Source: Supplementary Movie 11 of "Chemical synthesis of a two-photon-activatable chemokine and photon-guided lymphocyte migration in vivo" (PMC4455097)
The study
The authors chemically synthesised a "caged" form of the human chemokine CCL5 (hCCL5), carrying light-removable groups on two serines, and use two-photon laser light to release the chemokine at chosen places while filming T cells in culture and in living mice.

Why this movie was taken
It is a test inside the lymph node of a living mouse. Activated CD8+ T cells expressing GFP (green) were injected intravenously the day before; 20 µg hCCL5 was injected intravenously 30 min before imaging. A 920-nm laser images the GFP; a second, 720-nm laser does the uncaging, scanned along a line on all optical sections (3-µm steps), so in effect a vertical sheet. Left panel: Caged-hCCL5. Right panel: Control (its exact treatment in the lymph node is not stated). The red line, labelled "uncage region", marks the 720-nm scan path; it is absent in the first frame. The printed clock runs from 00:00 to 58:53 (apparently min:s), about 30 s per frame. Scale bar 50 µm.

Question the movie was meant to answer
How do T cells in the lymph node move and distribute before and during line uncaging, with caged chemokine and in the control?

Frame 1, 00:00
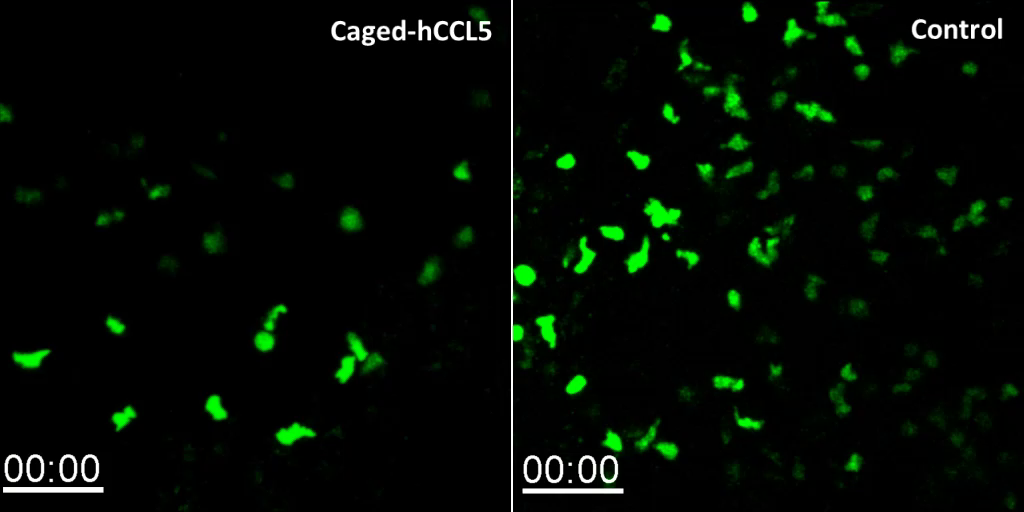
Activated CD8+ T cells, transferred a day earlier, have settled in the lymph node of a living mouse. Only they carry GFP, so the stromal cells, dendritic cells and resident lymphocytes packed around them appear as empty space. In other lymph node studies, T cells crawl at roughly 10 µm per minute along the fibroblastic reticular network, driven by actin flow and turning often, so that they scan many dendritic cells. Activated CD8+ cells commonly express CCR5, a Gi-coupled receptor for CCL5 that can polarise actin toward a chemokine source. The cages on two serines of hCCL5 presumably block receptor activation until 720-nm light removes them. The experiment asks whether a sheet of freed chemokine can redirect or gather cells already guided by the node's own cues.

No uncaging line is present yet, so this is the baseline. Many cells in both nodes are elongated, bent or lobed, some with a narrow extension, as expected of crawling lymphocytes; others are round, perhaps pausing or seen end-on. One frame cannot show speed or direction. Cells are scattered without a shared orientation, and the control field holds several times more of them, so each node is best compared with its own start. Dimmer cells may lie deeper or express less GFP; brightness does not report CCR5 signalling.

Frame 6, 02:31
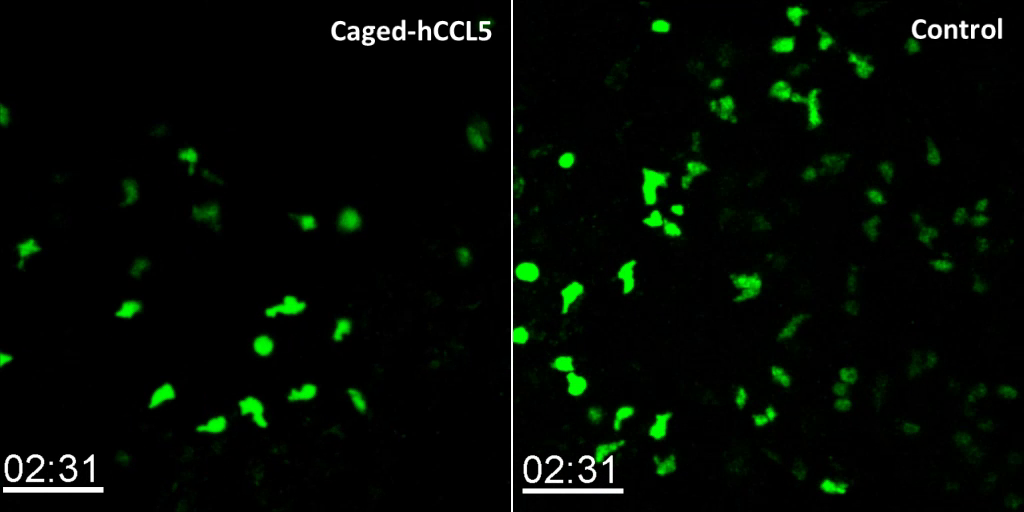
The T cells in both nodes are crawling on their own, with no uncaging line yet, so this is baseline motility with hCCL5 presumably still caged. In the caged-chemokine node, several cells travel about 20–25 µm in 2.5 min, roughly the 10 µm per minute seen in other nodes. They bend, stretch and round up as they go, as expected if actin-driven protrusion at the front is followed by contraction of the rear. Neighbours head in different directions, one cell enters at the side and another leaves, and no shared destination appears; local stromal guidance probably sets each path. Control cells also move and change shape.

A minority of smooth, round cells in both nodes barely shift throughout. That argues against their being crawlers seen end-on and favours arrest, perhaps from contact with an unlabelled dendritic cell, preparation for division, or poor health. Persistent motility shows that the injected caged chemokine does not generally immobilise the cells, but cannot prove it inert.

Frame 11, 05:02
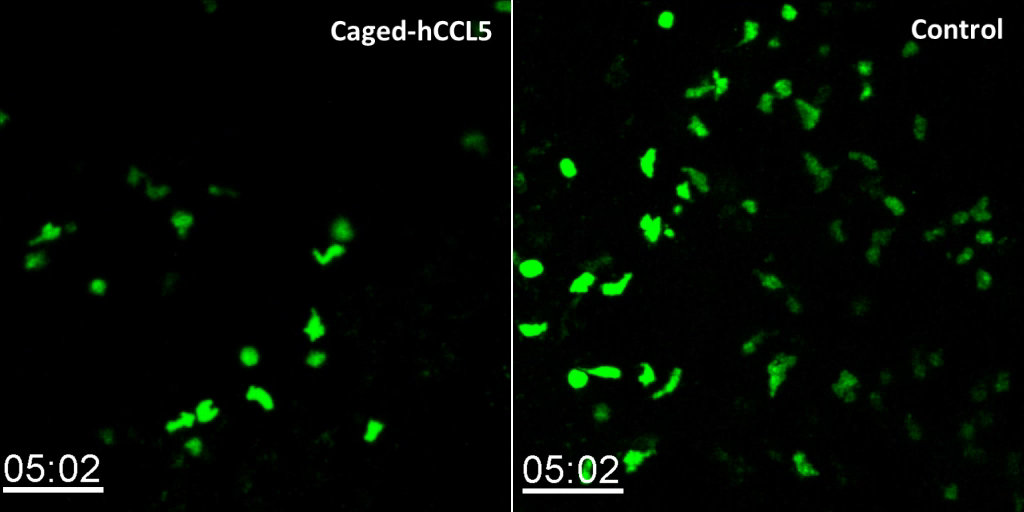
The T cells keep scanning under the node's own guidance; no uncaging line has appeared, so this is still baseline. In the caged-chemokine node, a large cell travelling with a trailing tail turns about 90°. Its body re-forms across the old axis, the tail lingers at the side, several lobes appear, and then it moves off the new way. Probably competing actin-rich protrusions resolve into one new front while myosin retracts the old rear. Such a turn needs no released CCL5, so later turns alone will not prove a response.

Two neighbours meet and separate again within about a minute, and a control cell stretches away from a round one, so contacts between labelled cells can be brief. Another caged-node cell fades within a minute, probably by crawling out of the imaged depth, so local counts fluctuate. Round cells remain nearly in place, one creeping about 8 µm, partly perhaps through tissue drift. Neither population gathers along a common line.

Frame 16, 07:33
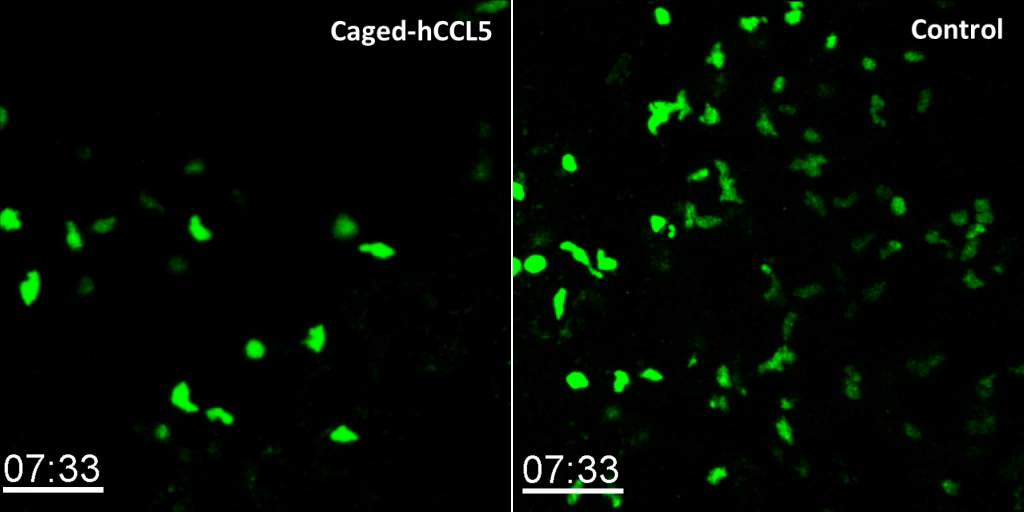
The T cells are still in baseline search, with no uncaging line, and this interval shows how they pass one another. In the control node, two crawling cells converge, look like one star-shaped body for about a minute, then separate into a long cell with a thin tail and a compact lobed one. They may have exchanged sides, or overlapped at different depths; either way they form no lasting bond, which agrees with the earlier brief contacts. Another control cell crawls about 20–25 µm and joins a group of neighbours, so small gatherings arise without uncaging.

In the caged-chemokine node, a cell slips away from a round neighbour, advancing about 15 µm in the first minute and then more slowly, probably through pulses of actin protrusion and contraction. Nearby, one cell brightens as a round one fades, probably through opposite movements in depth rather than a tissue shift. Headings remain mixed.

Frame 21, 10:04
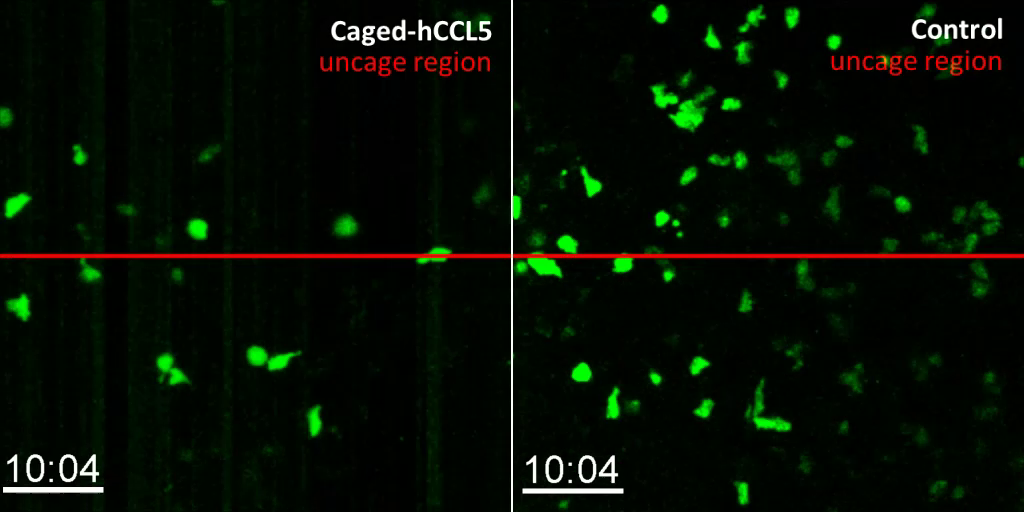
Uncaging has only just begun, with the line first drawn at 10:04 in both nodes, so nearly all this motion is still baseline. The 720-nm light should now be freeing CCL5 in the caged-chemokine node, but no response can be judged yet; the faint striping there is probably a light or detector effect, not chemokine.

Several cells were already bound for the line. One crawled almost 30 µm and now lies stretched along it, another crossed its future position by 09:33, and two neighbours had advanced roughly 20 µm toward it. Their headings cannot be attributed to released CCL5. Another crawler, trailing a tail, has reached a stationary round cell.

In the control node, a round cell elongates from about 09:03 and moves off about 15 µm with a broad front and thin tail. Its arrest was therefore a reversible pause, probably ended by renewed actin polarity, which weakens poor health as its explanation.

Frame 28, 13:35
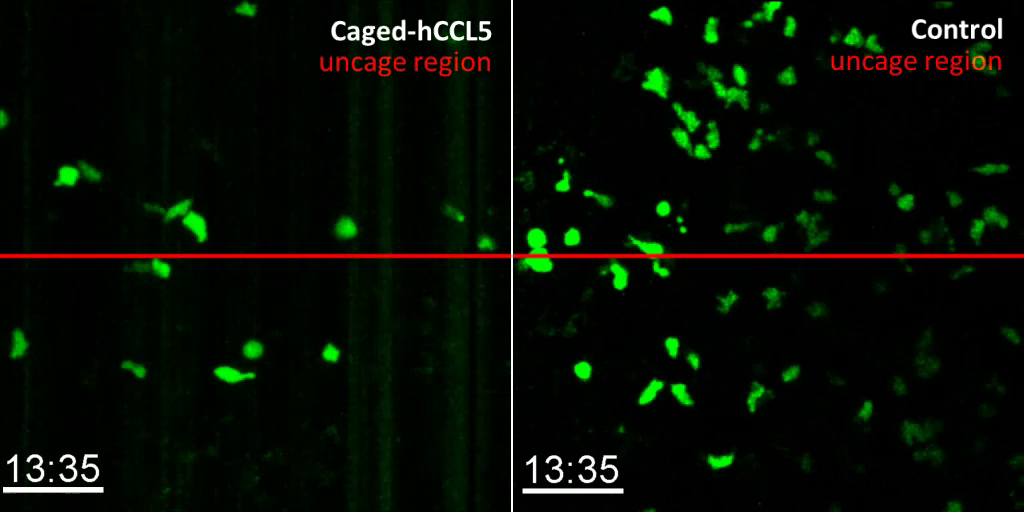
In the first 3.5 min of uncaging, the T cells keep their individual paths in both nodes, with no convergence on the line beyond what the control shows. In the caged-chemokine node, the cell stretched along the line does not stay: it is above it by 10:34, climbs about 20 µm by 12:04, then fades, probably into depth. Another approaches by about 34 µm but is still nearly 50 µm away and has rounded up, while one slips past its round neighbour roughly parallel to the line. If CCL5 is being freed, it is not yet overriding local guidance; its gradient may be shallow or still building.

One candidate response is a cell just beside the line that becomes angular from 11:04 and elongated by 13:35, hardly moving, as a dimmer cell joins it. Newly activated CCR5 could repolarise actin this way, but this cell was already elongated until about 09:03 and had rounded only briefly, so it may simply be resuming its earlier polarity.

Control cells also cross the line freely, and several gather into a ring-like group far from it. Others collect around one round cell that sat on the line's path throughout baseline, making three or four round bodies there by 13:35, so clusters need no released chemokine.

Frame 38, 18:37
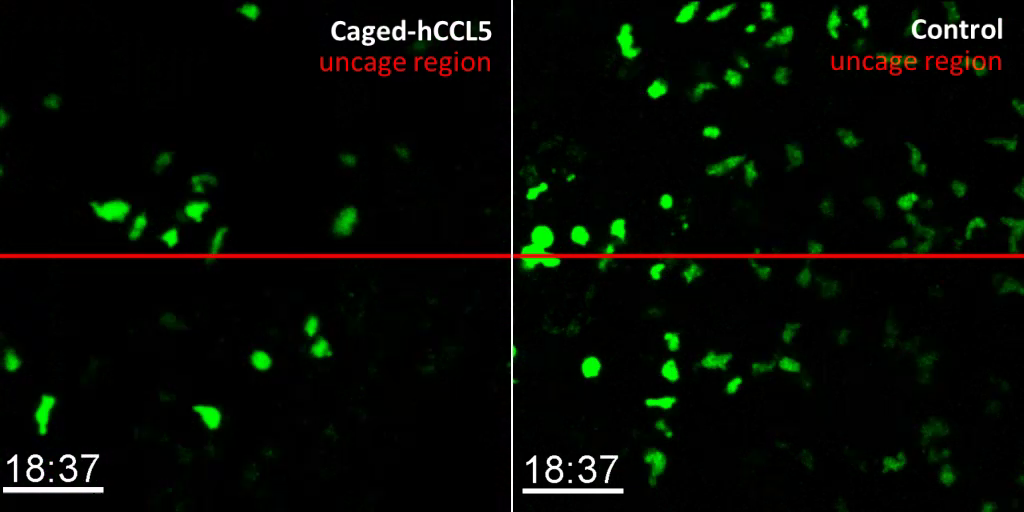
The T cells in the caged-chemokine node now show a first local pattern that would fit attraction to released CCL5, though it is not yet distinguishable from chance. Two neighbours beyond the line advance diagonally toward it by about 28 and 37 µm, the brighter one stretched along its path. A third creeps across, straddling the line for over two minutes before emerging among them, and a dim cell, probably rising from another depth, lies across the line by 18:37. Freed CCL5 could be biasing actin protrusion through CCR5, but a shared stromal strand could also funnel these cells.

The response is not general. An angular cell already beside the line stays there while its companion moves off, and a crawler below retreats about 20 µm. Another, entering from the far edge, climbs about 30 µm but remains distant. The number near the whole line has hardly changed.

In the control node, cells keep crossing the line, the ring-like group loosens and a new loose row forms elsewhere. The round cells already beside its line stay, so local gatherings, even one at the line, occur without a general pull to it.

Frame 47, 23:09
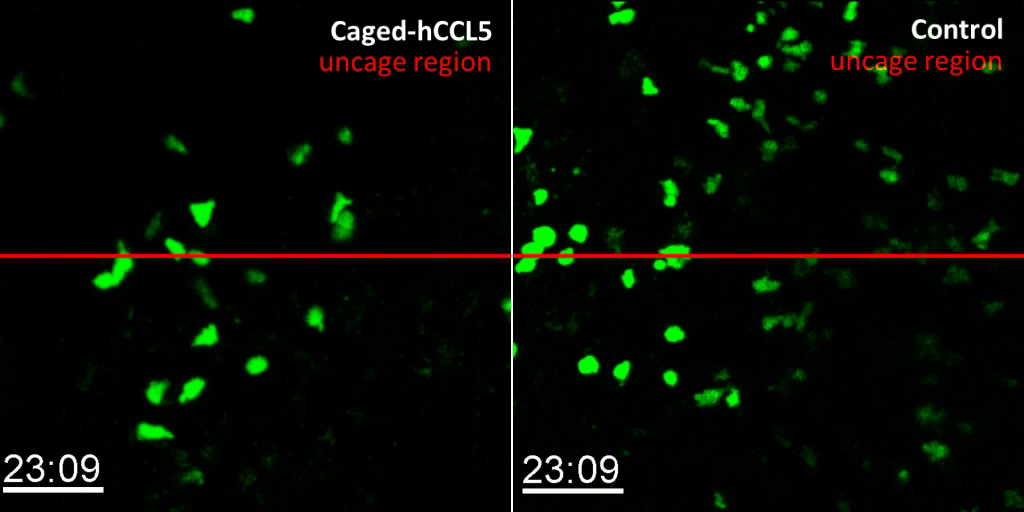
The T cells in the caged-chemokine node now reach the uncaging sheet in greater numbers, but pass through rather than stop there. The bright cell that had advanced earlier stalls just short of the line, sends out several lobes for about two minutes, then resolves into one front and crosses after 22:08. A smaller neighbour crossed along the same path first, so a shared stromal strand could explain both, as could CCR5 sensing freed CCL5 with no clear gradient close to the source. Another cell lengthens until it touches the line, and a dim one approaches diagonally by nearly 30 µm.

Farther away, one crawler runs about 70 µm largely parallel to the line while another passes the opposite way, so any attraction remains local. Two cells there brighten almost in place, probably entering from another depth, which inflates the local count. Control cells also cross and lie on the line, while their loose row breaks up. Attraction remains possible but unproven.

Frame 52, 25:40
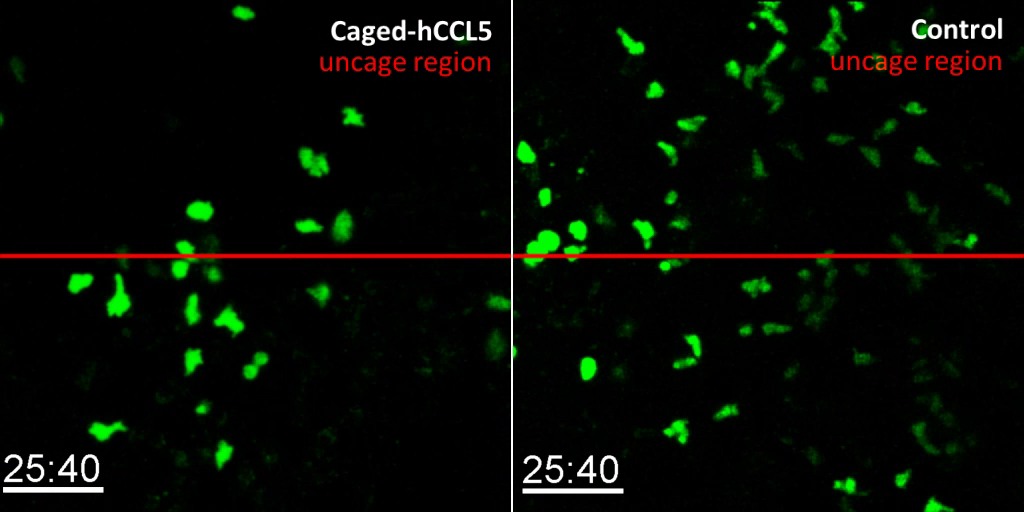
The T cells in the caged-chemokine node now form the clearest stream toward the sheet so far. Two neighbours that started nearly 70 µm below the line travel one behind the other, about 40 and 25 µm, while a third turns toward it from behind. Two dimmer cells also approach, and a pair lingers across the line. Freed CCL5 sensed through CCR5 could bias their fronts, but single-file travel at one site also suits a shared stromal strand. Yet the two cells that crossed earlier merge in outline, separate and end 10–20 µm beyond the line, one trailing its tail back toward it, so the sheet does not trap cells.

A round cell below the line, nearly still since 00:00, divides. It lengthens in place from 23:39, furrows at its waist by 24:39 and becomes two touching round daughters of about 50 and 57 µm² by 25:40, from a mother of about 93 µm². Their combined GFP matches hers, so a second cell did not slide in. Rounding at mitosis is near universal in animal cells (PMC7423972), so division probably explains at least the end of this cell's long arrest.

A control cell also travels about 25 µm up and across its line, and another leaves a pause, so directed-looking runs still need no CCL5.

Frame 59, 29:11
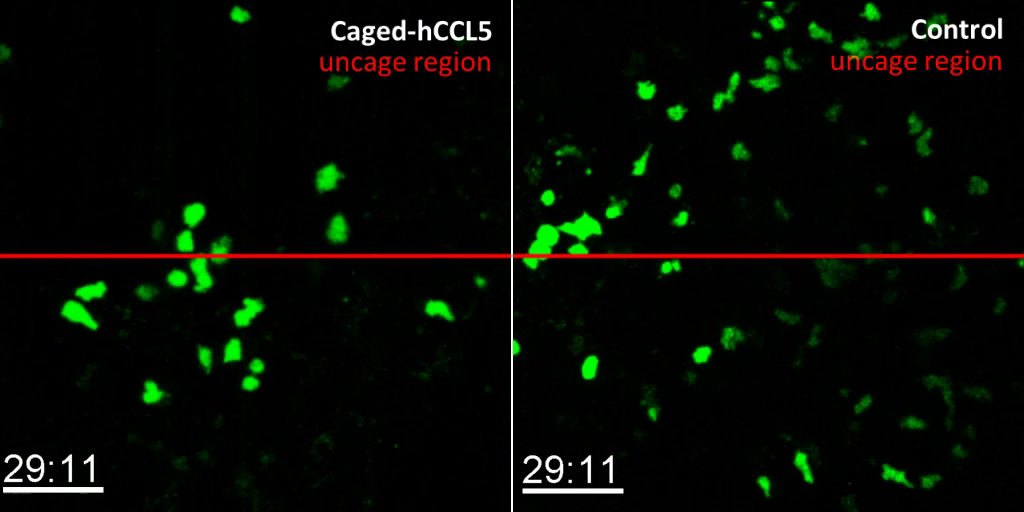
The T cells in the caged-chemokine node now form a compact group of about six astride the sheet, while the stream feeding it breaks up. The leading follower advances roughly 25 µm in about 2.5 min, then stays on the line beside a cell that lingers just below, so at least one arrival pauses rather than passing through. Local CCL5 could be holding cells there, as could a dendritic cell contact or a stromal junction.

Behind it, one neighbour stalls. Another sends out two arms in a V, then resolves into one front and moves about 20 µm parallel to the line. A third climbs nearly 50 µm but remains about 50 µm short. One cell beyond the line retreats about 20 µm to meet a neighbour, arguing against uniform attraction.

The two daughters of the recent division stay side by side and round, each dimming in turn as the pair tilts in depth; neither has resumed crawling. In the control node, a crawler runs over 20 µm into a bright cluster bordering its line, so gathering there does not identify a CCL5 response.

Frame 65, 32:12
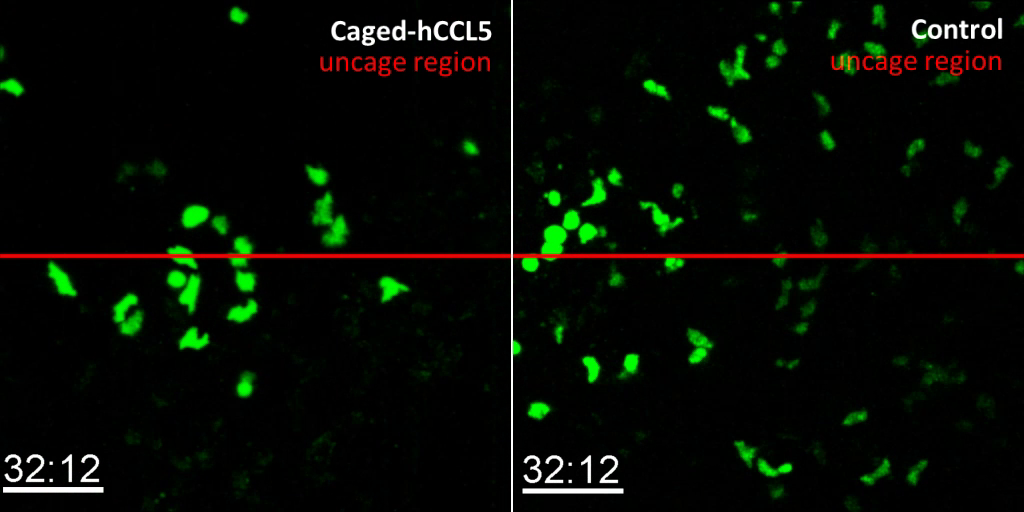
The T cells in the caged-chemokine node are still accumulating around one stretch of the sheet, where a second file of cells has formed beside the existing group. Two neighbours that had stalled or bent aside climb about 15–20 µm one behind the other, to about 12 and 27 µm from the line, and join cells already straddling it. A third crosses about 30 µm diagonally from farther below. Renewed approach by several cells fits CCR5 guidance by freed CCL5, but single file still suits a shared stromal strand. A smooth round cell just below the line stays put, so part of the group is arrested rather than newly attracted.

Opposing movements continue: a dim cell beside the group leaves upward by about 30 µm, and another retreats from below the line to pair with a crawler. Of the two daughter cells, one dims and slips behind the other, a change in depth rather than a reversal of the division.

In the control, the bright cluster beside the line loosens in outline into a row of about five round, mostly touching cells, but it stays there. Persistence of a group at the line is therefore common to both nodes.

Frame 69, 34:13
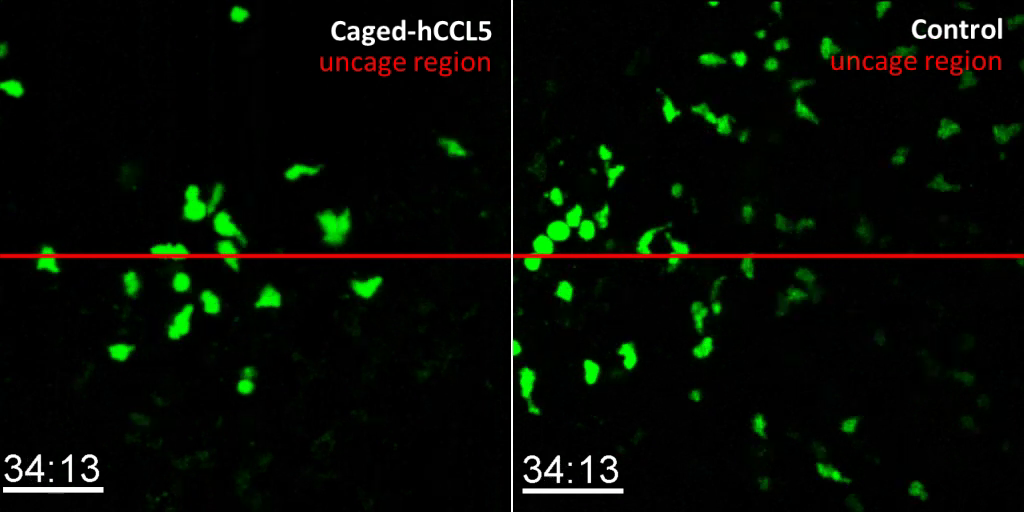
The T cells keep the gathering astride the sheet in the caged-chemokine node, but as a group with turnover rather than a trapped one. The file continues straight through: its leading cell moves about 13 µm beyond the line, trailing a tail back toward it, while the next crosses behind. A lobed cell from below draws into one front with a thin rear and climbs nearly 20 µm toward the line; another reaches the line well to the side by 33:13 and lingers.

Others oppose this. An elongated cell backs off about 16 µm, one leaves the file largely parallel to the sheet, and two touching neighbours part, one toward the line and one away. If CCR5 senses freed CCL5, it probably biases paths weakly, without overriding local cues or providing a stop signal.

The two daughters of the earlier division show as separate round cells again at 33:13, one dimmer and so probably deeper; about 7.5 min after separating they still have not moved off.

In the control, about six round cells cluster beside their line.

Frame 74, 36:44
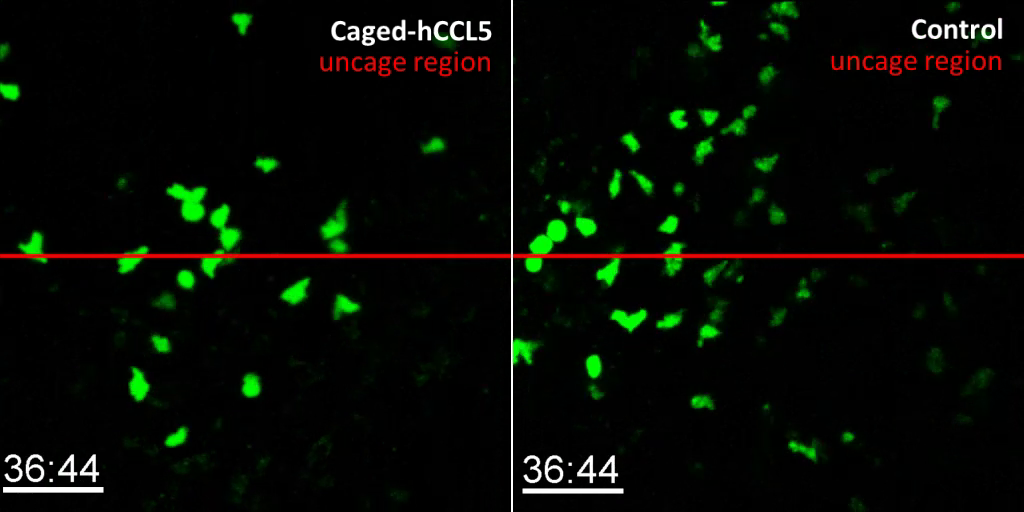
The T cells astride the sheet in the caged-chemokine node now queue rather than stream through. The cell that had been climbing from below covers nearly 20 µm more to reach the line, joining two ahead of it that clear the line but slow to under 10 µm in 2.5 min. They might be losing direction where freed CCL5 has no steep gradient, or be crowded behind the cells beyond the line. Another cell slides about 18 µm along the sheet, stretched across it.

Elsewhere below the line the movement is outward. The elongated cell that had already been backing off spreads, compacts and retreats about 14 µm farther, its neighbour backs off about 18 µm, and a third moves away while dimming, probably into depth. Local cues therefore still override any attraction.

The two daughters overlap into one compact outline at 36:44, after one briefly elongates while still touching its sister, perhaps an early sign of returning polarity.

In the control, four round cells stay beside the line while their companions leave or fade, and a crawler approaches by about 18 µm, so neither approach nor clustering requires freed CCL5.

